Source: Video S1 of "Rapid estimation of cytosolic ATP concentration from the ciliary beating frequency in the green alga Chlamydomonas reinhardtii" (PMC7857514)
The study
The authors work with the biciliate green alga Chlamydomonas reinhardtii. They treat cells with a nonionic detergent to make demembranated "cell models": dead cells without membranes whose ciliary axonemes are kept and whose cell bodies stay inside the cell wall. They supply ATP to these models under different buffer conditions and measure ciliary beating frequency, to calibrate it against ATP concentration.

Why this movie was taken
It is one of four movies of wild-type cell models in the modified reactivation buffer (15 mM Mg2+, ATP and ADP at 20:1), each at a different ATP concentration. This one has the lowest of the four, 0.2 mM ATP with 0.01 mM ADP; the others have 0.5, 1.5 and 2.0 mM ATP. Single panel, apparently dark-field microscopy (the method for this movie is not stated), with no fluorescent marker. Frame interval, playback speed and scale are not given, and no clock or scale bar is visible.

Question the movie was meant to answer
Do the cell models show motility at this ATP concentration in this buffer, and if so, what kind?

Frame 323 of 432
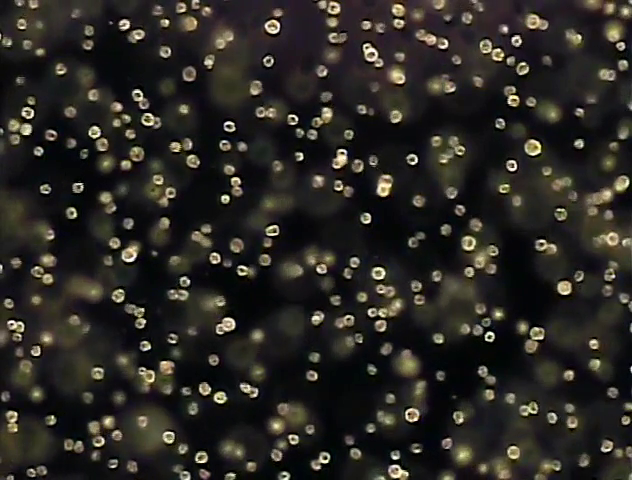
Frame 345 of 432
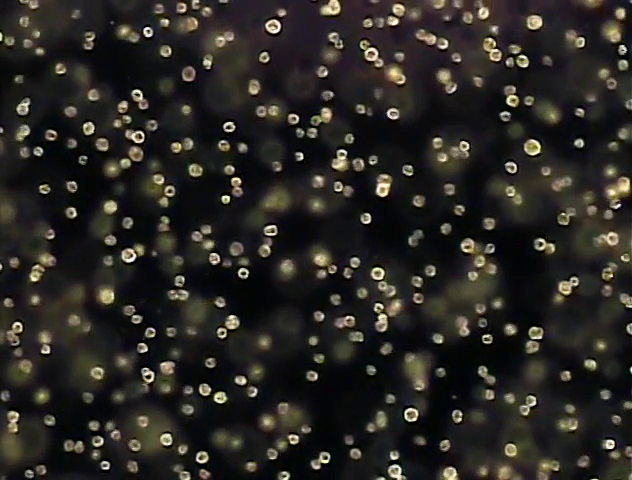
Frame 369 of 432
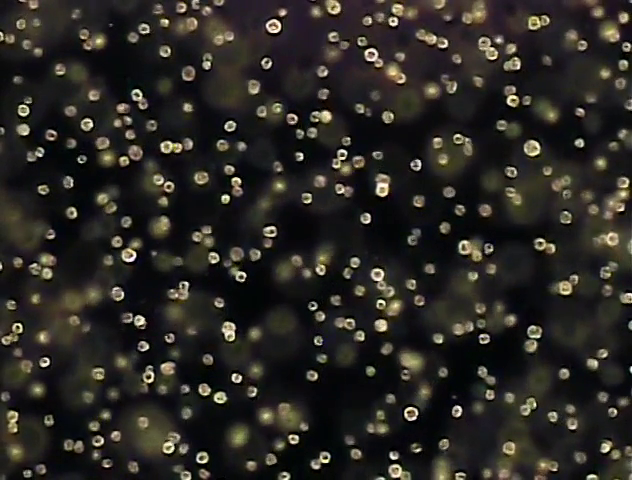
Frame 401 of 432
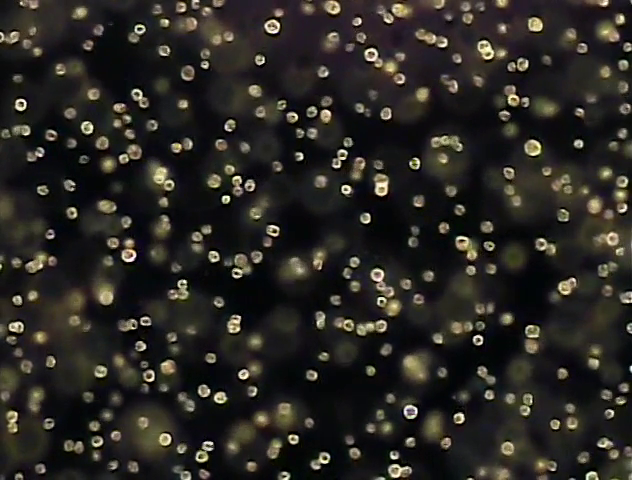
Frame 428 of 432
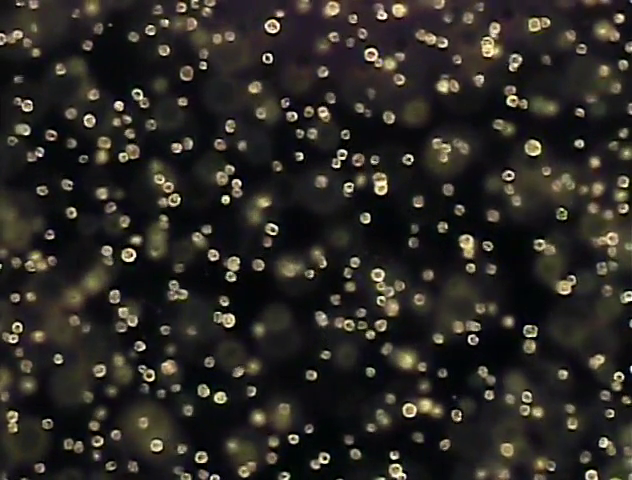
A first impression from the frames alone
One model travels on a serpentine path that alternates turning sense, as a helix would look from the side. Linked across the sheets, what looks like one model moves down-left (323-345), right to touch the resting pair (369), back left (382), down while blurring (395), right (407-419, sharp again), then down-left (428-432). Its left and right extremes recur about every 45-50 frames while it advances several body diameters. Projected step length per frame stays fairly even, which supports the linking. Notes 18-19 described parts of this as separate arcs, the last of them clockwise, but the bend before it is counterclockwise. Alternating curvature with focus changes is what a helix viewed side-on would give. Living wild-type cells are known to swim helically. The inference is that some models keep a working three-dimensional helical stroke at 0.2 mM ATP, and that planar 'clockwise' and 'counterclockwise' labels can both come from one such path. Before about frame 323 a body at the same place seems to loop nearly in place with a similar period, so the helix may also have changed pitch or axis.

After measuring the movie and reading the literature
Dead, ATP-revived alga weaves like a corkscrew swimmer
One membrane-stripped algal cell revived with ATP weaves left and right with an even rhythm, most likely a corkscrew path seen from the side, although its depth could not be shown directly.

Two limits come first. Depth cannot be measured here, and the focus rhythm of this one model is not statistically distinguishable from noise. And the movie may not be the 0.2 mM one: file labels appear shifted by one place, so it is probably the 0.5 mM video (inferred). The claim is therefore 'at low ATP', for one model.

What is seen is clear. A bright membrane-stripped model follows one unbroken weaving path from frame 323 to the end. It can be followed continuously, and the resting pair it touches remains separate. Five successive lateral extremes are 23 to 27 frames apart, a period near 48 frames; the swing is about 9 px and the advance about two body diameters per period. Turning sense alternates, so clockwise and counterclockwise labels can both arise within one path. The first reader's even step length is wrong: the model slows at all five turns and is faster at all five midlines.

That slowing favours a helix. Viewed from the side, a helical swimmer moves along the line of sight at its lateral extremes. The measured modulation, 0.26, is nearer the 0.34 simulated for a helix than the 0.03 for a planar wave of constant speed. Yet neighbours could also slow it: four of five turns are near a sharp resting body and the fifth over a hazy one. Distance to sharp neighbours explains less of the speed (0.12) than the rhythm does (0.41), and the path is crowded almost throughout. Contact-shaped turns, or a planar path that slows when turning, remain possible.

Weaving paths occur in all three other movies opened. Only in mmc4, the most motile, does focus support a helix: of 113 weaving tracks, 46 have a measurable focus rhythm and 78% of these lie near the expected quarter cycle. The same test gives nothing significant in the main movie (8 of 14), mmc3 (13 of 23) or mmc1 (16 of 23).

Earlier the same model circled nearly in place at a similar period. A helix changing axis is one reading; being held by neighbours is another.

The paper reports beat frequency, and no path analysis was found in the text and figures examined. Helical swimming of live cells and three-dimensional beating of reactivated axonemes are known, as is rotation of one-ciliated models. What remains is an expected extension, probable but unproven for this model. Cause, handedness, depth and scale are untested.

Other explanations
1. Turns caused by neighbours (about 0.2). For: 4 of 5 turns are within 10.5 px of a sharp resting body, the fifth (frame 393) lies over the hazy body, and speed correlates with distance (rho 0.29, p 0.002; frames are not independent). Against: 87% of frames 319-432 are within 13 px of some fixed body; at 393 the nearest sharp body is 16 px away; at 405 the model is 9 px from one yet fast; contact does not predict even timing. Not excluded, especially mixed with rival 2.
2. Planar zigzag from alternating imbalance between the cilia (about 0.15). Against: a constant-speed planar path fails the speed test. A planar path that slows at turns would pass it, and the focus test in this model does not exclude it.
3. Several models joined in error (under 0.01): excluded by tracking.
4. Drift or repeated frames: excluded.

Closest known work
PMC7617974 (opened passages) is nearest: live Chlamydomonas rotate at 1-2 Hz on left-handed helices because of a non-planar beat; it cites isolated ATP-reactivated axonemes beating in three dimensions. Same: helical path. Different: live cells.
PMC12053360 (opened passages): one-ciliated uni1 models at 1 mM ATP rotate at 1.7 Hz against 4.3 Hz live, more often clockwise. Same: demembranated models with chiral motion. Different: rotation with little translation.
Left as new: a probable helical path of one wild-type, two-ciliated, translating cell model at low ATP, plus quarter-cycle focus timing in 46 tracks of mmc4. Kamiya and Witman 1984, on such models, was not opened and may already describe helical paths.

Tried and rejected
Focus periodicity in this model: not significant against surrogates. Focus phase across tracks: not significant in the main movie (8 of 14 tracks, p 0.63), mmc3 (13 of 23, p 0.19) or mmc1 (16 of 23, p 0.14); significant only in mmc4.
Speed phase across the population: smoothing alone mimics it, not used.
Ellipse fits: many sit at the period limit; not used. Drift perpendicular to the swing cannot separate helix from planar wave.
Comparing periods with ATP (medians 55, 42, 36, 28 frames for mmc1, main, mmc3, mmc4): rejected, since mmc1 sits at the fit limit, frame rates are unknown and labels look shifted.
In checks, 'S1', 'S2' and 'S3' mean main, mmc3 and mmc4. Handedness was not attempted, as the sign of defocus is uncalibrated.

